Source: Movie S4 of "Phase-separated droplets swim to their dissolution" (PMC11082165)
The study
The authors work with cell-free liquid droplets, formed by mixing bovine serum albumin (BSA) with the polymer PEG 4k, and test how such condensates respond to chemical gradients, made either by an enzyme inside the droplets or applied from outside.

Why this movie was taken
It exposes passive (enzyme-free) droplets to extreme external gradients of NH3 and NaOH. Droplets sit in a narrow bridge between two reservoirs, one with plain dilute phase (green in the schematic), the other with dilute phase plus the solute (yellow). After a title card, the NaOH section (labelled ΔpH = 6.6) shows the chamber schematic and on-screen text at left, a plot of pH against position y in the middle, and the microscope view at right. Green: 0.2 µm fluorescent particles, used to trace flow inside droplets. Red: Rhodamine-B, which concentrates in droplets. Elapsed time is printed; scale bar 50 µm in the NaOH section. The layout of the NH3 section was not checked.

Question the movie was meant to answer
How do passive droplets, and the particles inside them, behave when exposed to a strong gradient of base?

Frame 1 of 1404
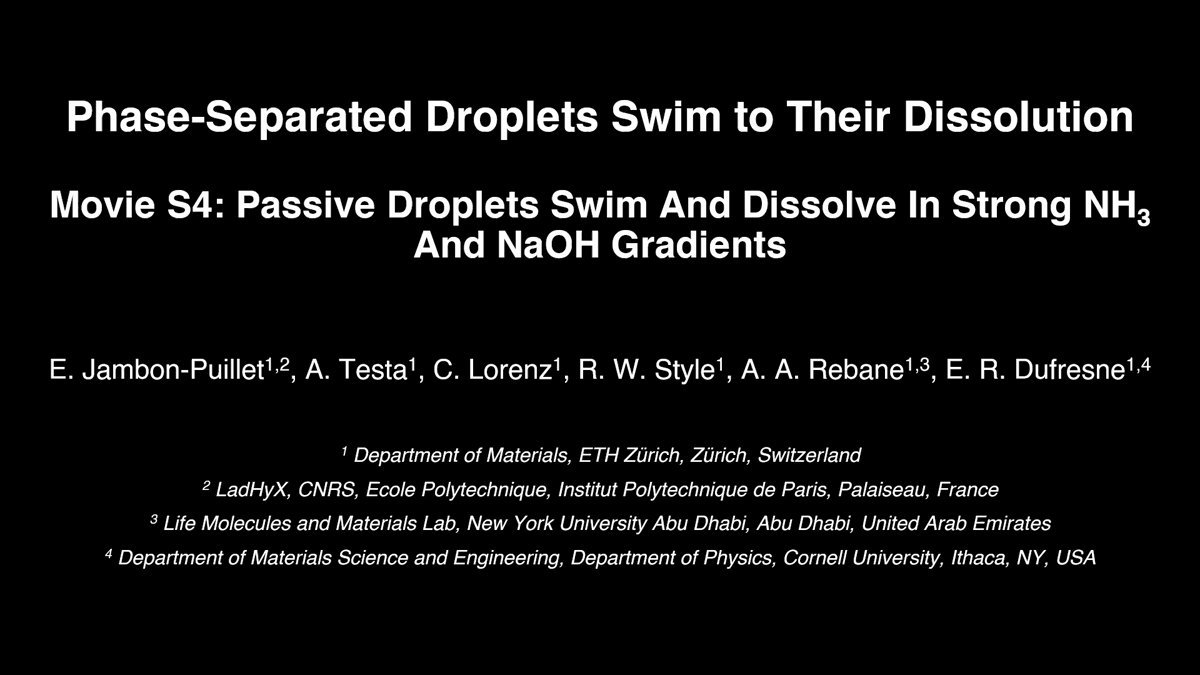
The system is a cell-free model of a biomolecular condensate: BSA mixed with PEG 4k separates into protein-rich droplets within a PEG-rich dilute phase. In such mixtures, PEG is thought to crowd BSA together by depletion, while electrostatic repulsion between proteins opposes condensation. BSA carries net negative charge above its isoelectric point, near pH 4.7, so base should strip more protons, increase repulsion and push the mixture toward a single phase.

These droplets contain no enzyme, so any directed response must come from the gradient that NH3 or NaOH sets up across the bridge between reservoirs. In similar BSA-PEG droplets, interfacial tension falls from roughly 40 µN/m below pH 7.6 to 23 µN/m above pH 8.2 (PMC8560906). The surface should therefore be pulled toward the less basic, higher-tension side, with a return flow through the interior, driving the droplet toward the base. The 0.2 µm tracer particles can test for that circulation, but not for its cause: a bulk, diffusiophoretic flow of protein would give a similar internal pattern (PMC8560906). Rhodamine-B should report droplet position, size and persistence, although its loss could reflect changed partitioning as well as dissolution.

No droplet is visible yet, because this frame is only a title card. It announces the authors' conclusion that passive droplets swim and dissolve in both gradients, but provides no evidence of the droplets' starting state.

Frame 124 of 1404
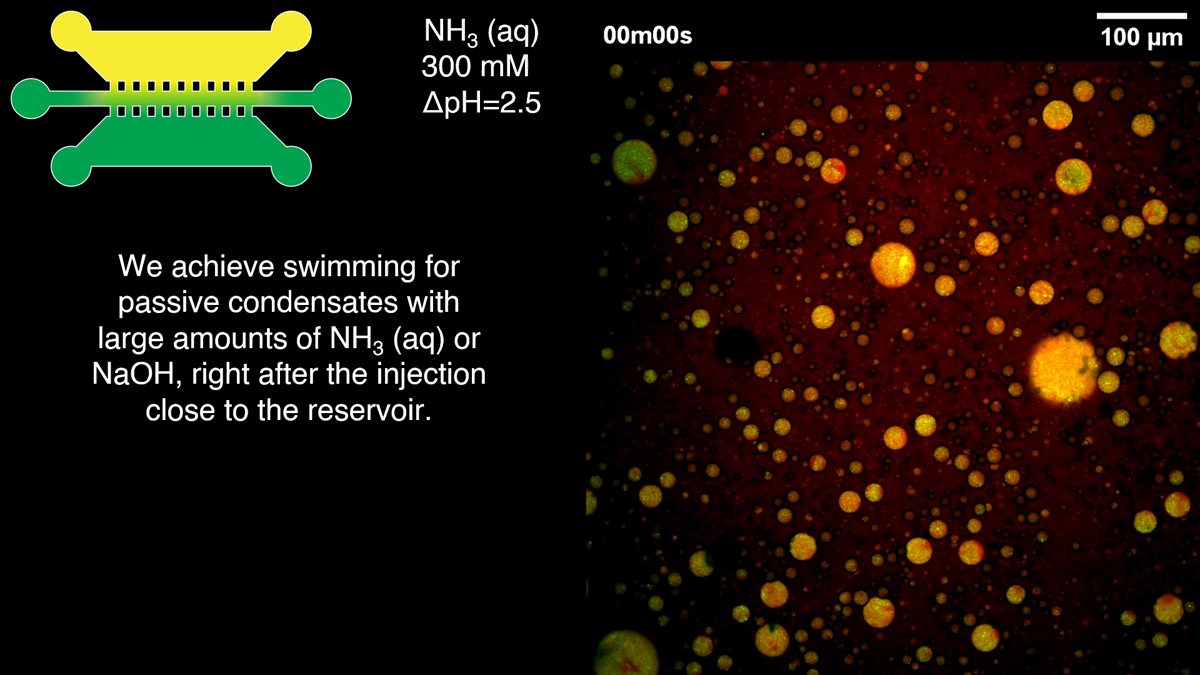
The BSA-rich phase now appears as a population of liquid droplets at the start of NH3 exposure (300 mM, ΔpH 2.5). Interfacial tension keeps them round, from a few micrometres to about 75 µm across, with most below 10 µm, so the mixture is still well inside its two-phase region. Rhodamine-B and the tracer particles both concentrate in the droplets, with only faint Rhodamine-B outside, so the particles can report internal flow. They are already patchy in several droplets, so an uneven interior later will not by itself prove flow.

The clock reads 0 min, so this is one starting state: neither swimming nor dissolution is visible yet. The on-screen text places the effect right after injection, near the reservoir, which fits a diffusing gradient that is steepest early and close to its source. Small, uncharged NH3 should probably cross the droplet interface readily and raise pH inside too. Rhodamine-B dims toward one side, but uneven illumination could explain that.

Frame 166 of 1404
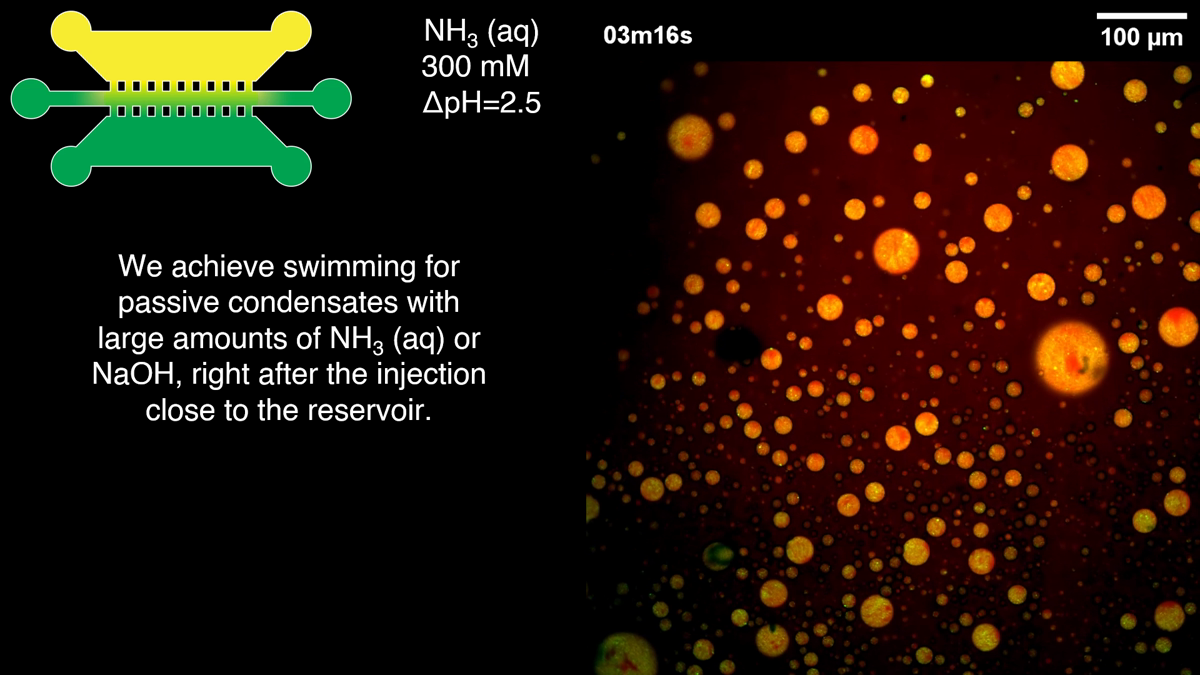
The NH3 response is now spreading through the droplet population from one side, presumably the reservoir side. Droplets there were almost static at 21 s, but by about 1 min they show more Rhodamine-B relative to tracer, and this state reaches mid-field by 3 min. Droplets on the far side barely change, so the front fits diffusing base rather than bulk drift.

Behind the front the droplets migrate toward the presumed base source, some by only 10-20 µm but others by nearly 50 µm or more, with sideways drift near the dim edge. Particle-poor streaks appear inside several droplets, often along the direction of travel, and shift between frames, suggesting internal circulation. This supports the Marangoni prediction, although local flow after injection could contribute.

At least one neighbouring pair coalesces, so the droplets remain liquid. The smallest droplets thin out near the source through dissolution, merging or focus change, while large ones have not clearly shrunk. The Rhodamine-B shift could be pH-altered partitioning.

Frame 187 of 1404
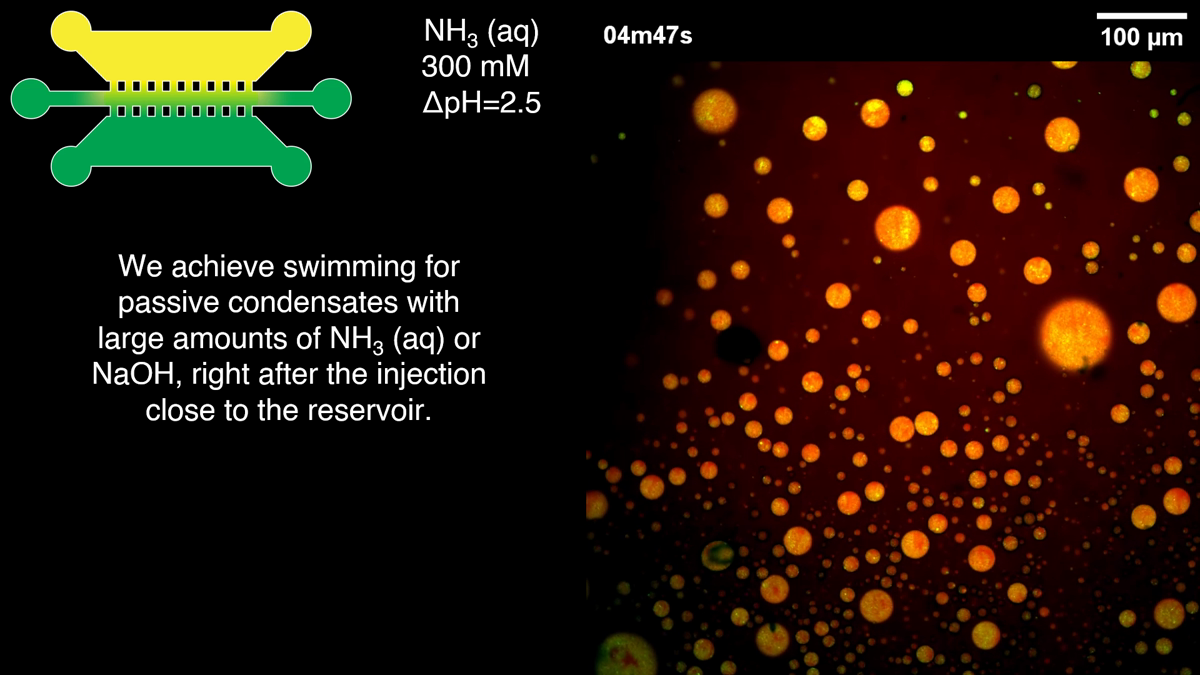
The droplets keep migrating toward the presumed NH3 source, and those nearest it are now losing material. Large droplets (30 µm and more) outside the far side advance about 20-30 µm in 91 s (about 0.3 µm/s), mid-sized ones typically about 10 µm, and those farthest from the source only a few micrometres, so speed already rises with radius as well as with nearness to the base. The largest droplet slides past a dark mark that stays put, so it is moving relative to the chamber. Some small droplets near the source barely move while neighbours advance, which argues against simple bulk drift, though these may be stuck to a surface.

Near the source, many small droplets shrink by 1-3 µm, dim in Rhodamine-B and brighten in tracer, reversing the earlier shift. Probably BSA and dye escape while the 0.2 µm particles stay trapped and concentrate in the remnant; large droplets keep their dye and have not clearly shrunk. The dye-rich state meanwhile spreads toward the far side.

Tracer-poor patches redistribute, and several neighbouring pairs fuse. One fused droplet near the source briefly carries a tracer-rich cap that starts to mix in within seconds, so the interior is still fluid. Fusion alone can therefore create uneven interiors, weakening them as proof of Marangoni flow.

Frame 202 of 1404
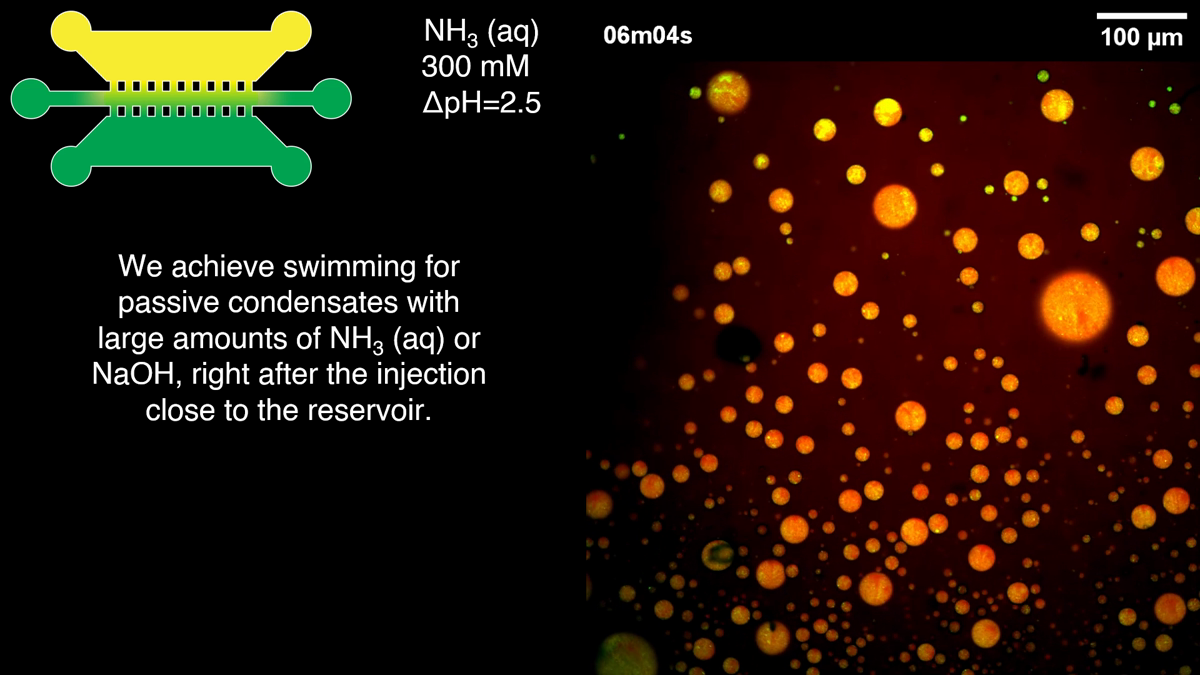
The droplets continue up the presumed NH3 gradient while the smallest dissolve. In 77 s the largest advances about 30 µm, at roughly 0.4 µm/s, while several far-side droplets move little. Near the source, a mid-sized droplet advances about 20 µm past small, tracer-rich remnants that hardly follow, further evidence against bulk flow, unless the remnants are stuck.

In the largest droplet, tracer gathers toward the rear, then forms a streak along the travel axis before spreading out again. This fits the circulation expected of Marangoni propulsion, although an unseen fusion could have seeded the patch.

Dissolution remains size-dependent: tiny mid-field droplets become sparser, partly through fusion, and small ones near the source become more tracer-dominated, while the largest keeps its diameter. A higher surface-to-volume ratio probably costs small droplets BSA fastest. One tracer-rich remnant merges with a larger neighbour, whose interior becomes tracer-rich within 14 s, so the larger droplet's enrichment need not mean it dissolved.

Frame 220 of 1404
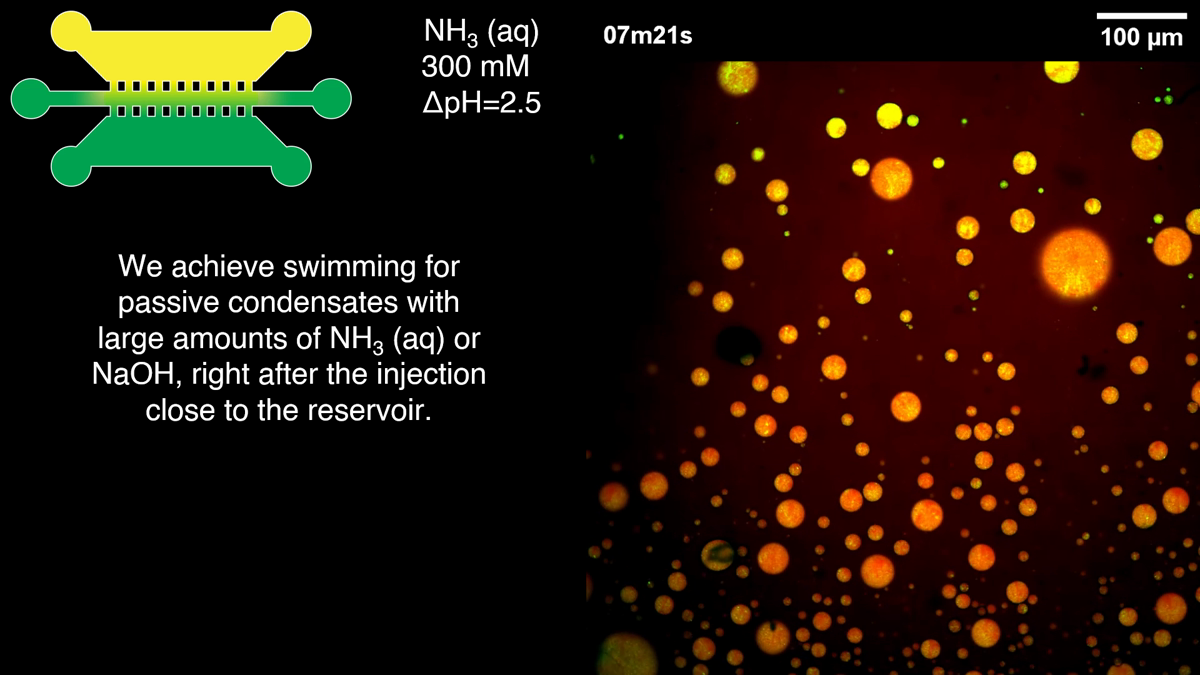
The largest droplet is speeding up toward the presumed NH3 source, covering nearly 50 µm in 77 s (about 0.6 µm/s, up from 0.4), while the second largest moves about 30 µm and a mid-sized far-side droplet about 10 µm. Marangoni speed should rise with radius and local gradient, so both probably contribute. Near the source, one droplet advances about 40 µm while another of similar size stalls; surface adhesion explains that better than a flatter gradient.

In the largest droplet, tracer gathers at the rear again, now fanning forward in streaks. With no obvious fusion beforehand, this recurrence strengthens the case for internal circulation.

Moving droplets also appear to absorb tracer-rich remnants: at least two vanish on contact, and their hosts turn more tracer-rich. Elsewhere, most mid-sized droplets near the source narrow by 1-3 µm and brighten in tracer without clear fusion, while their Rhodamine-B stays almost unchanged. Shrinkage has therefore reached mid-sized droplets, and trapped particles are probably concentrating as BSA leaves. The largest still keeps its diameter.

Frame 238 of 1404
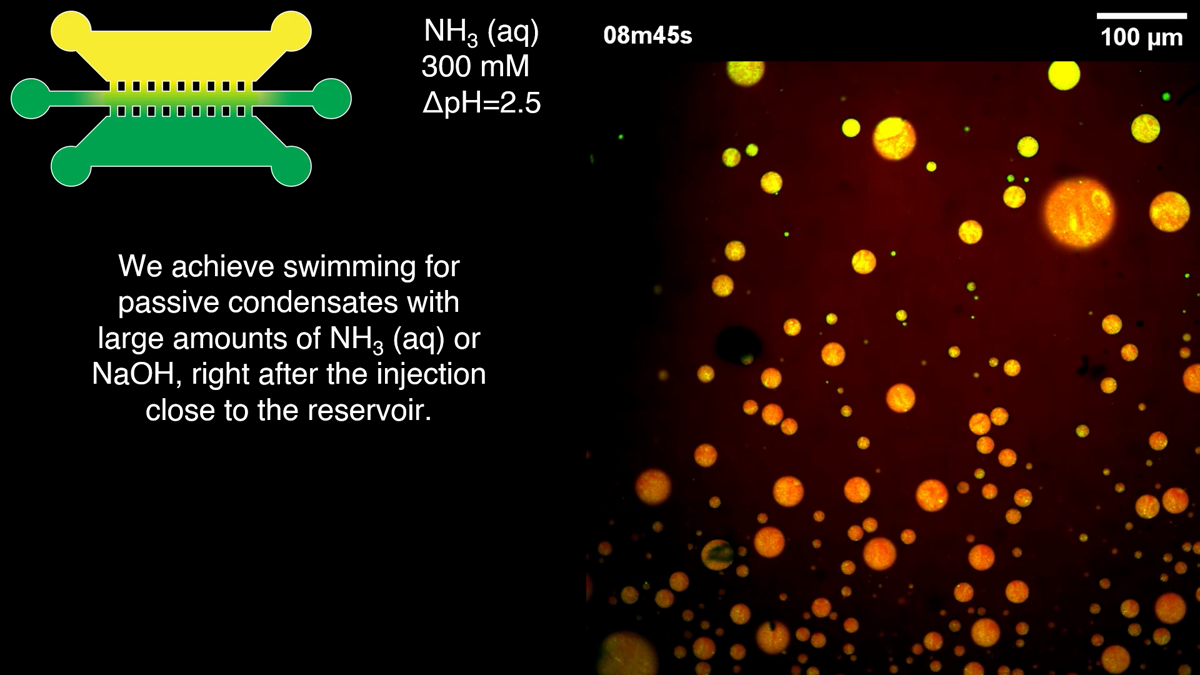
The larger droplets now outrun and swallow their smaller neighbours as they climb the presumed NH3 gradient. The largest covers about 55 µm in 84 s (nearly 0.7 µm/s) and the second largest about 45 µm, while a mid-sized droplet farther back manages only about 10 µm. This again fits speed rising with radius and probably local gradient.

The largest runs into a small droplet ahead and fuses with it within about 14 s. The newcomer's tracer forms a cap at the front, then opens into a loop inside, while the older rear streak detaches and advances toward the centre. Forward flow along the axis is what Marangoni circulation predicts, although fusion itself stirs the interior.

The second largest fuses with a neighbour early on; that patch fades within about 30 s, before a tracer-rich droplet ahead merges as a bright new cap. Fusion therefore drives much of the present enrichment and offsets losses: the largest still has not shrunk, but its stable diameter cannot rule out dissolution.

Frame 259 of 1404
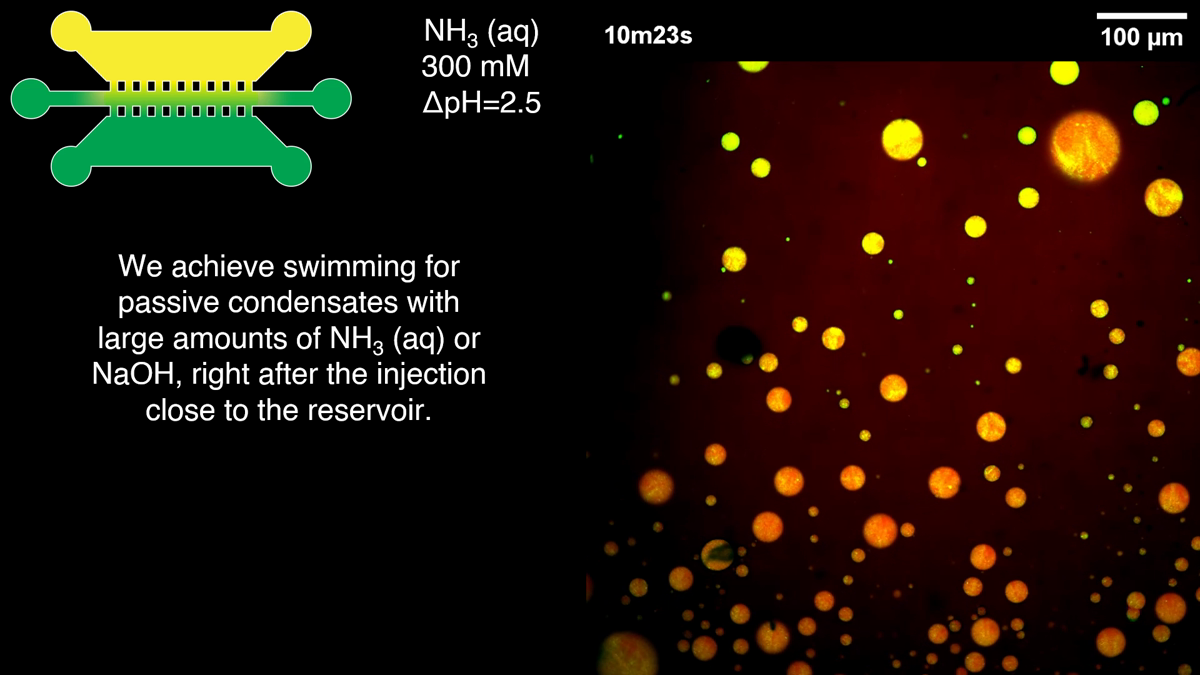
The largest droplet is still accelerating toward the presumed NH3 source, covering about 75 µm in 98 s (nearly 0.8 µm/s), while the second largest almost stops. Radius and distance from the source therefore cannot alone set speed; surface adhesion or a lost interfacial tension difference might explain the stall.

That stalled droplet stays about 45-46 µm across after absorbing a small neighbour, so fusion may be masking some loss. The tracer-rich cap from its last large fusion spreads only slowly: after more than 90 s it still fills the leading side while the trailing side stays tracer-poor. Slow mixing fits weak internal circulation in a droplet that no longer swims. Several other droplets near the source shrink by a few micrometres and concentrate their tracer, so dissolution has reached mid-sized ones. The largest shows no clear shrinkage.

Inside the largest, the loop left by fusion fades within about a minute, then tracer reappears at the rear and spreads into streaks, fitting renewed circulation, though a hidden fusion is possible. A smaller droplet beside its path shifts sideways toward its wake as it passes, perhaps drawn by its outer flow. Farther back, a cluster of four droplets fuses into one.

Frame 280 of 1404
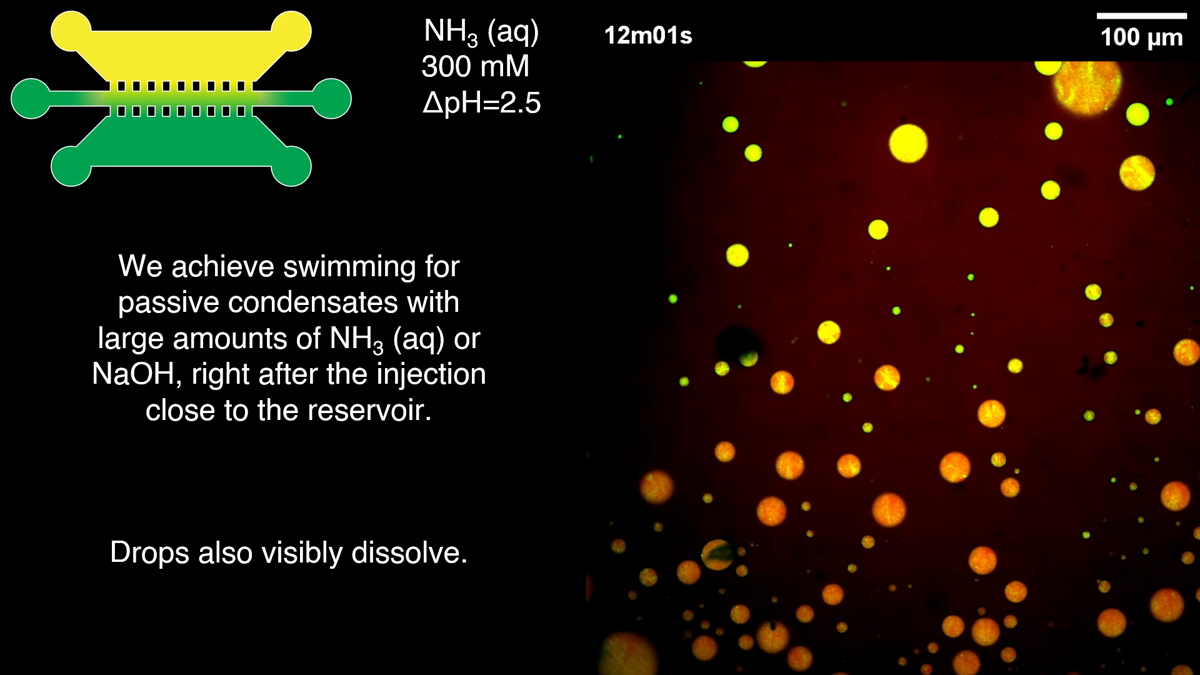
The largest droplet keeps swimming toward the presumed NH3 source but has stopped accelerating: it covers about 70 µm in 98 s, at a steady 0.7-0.8 µm/s. Its motion also stirs the dilute phase. One droplet ahead is pushed about 20 µm aside, while droplets on both flanks shift 20-30 µm toward its wake. That supports displacement by outer flow, although their own swimming must contribute.

The stalled second-largest droplet absorbs a tracer-rich remnant within about 28 s, yet narrows slightly, becomes uniformly tracer-rich and slips back about 5 µm. Its Rhodamine-B stays as bright as before, so its particles are probably concentrating as BSA leaves. Its propulsion has probably faded, perhaps because base on both sides evened out its interfacial tension, leaving it to passing flow. Similar tracer-rich droplets nearby shrink by 2-3 µm, matching the authors' on-screen statement about dissolution.

The largest still shows no clear shrinkage, but tracer streaks keep rearranging inside it. Its tracer brightens slightly late, before any obvious fusion, so its own loss of BSA may be starting. Farther back, neighbours still fuse, so those droplets remain liquid.

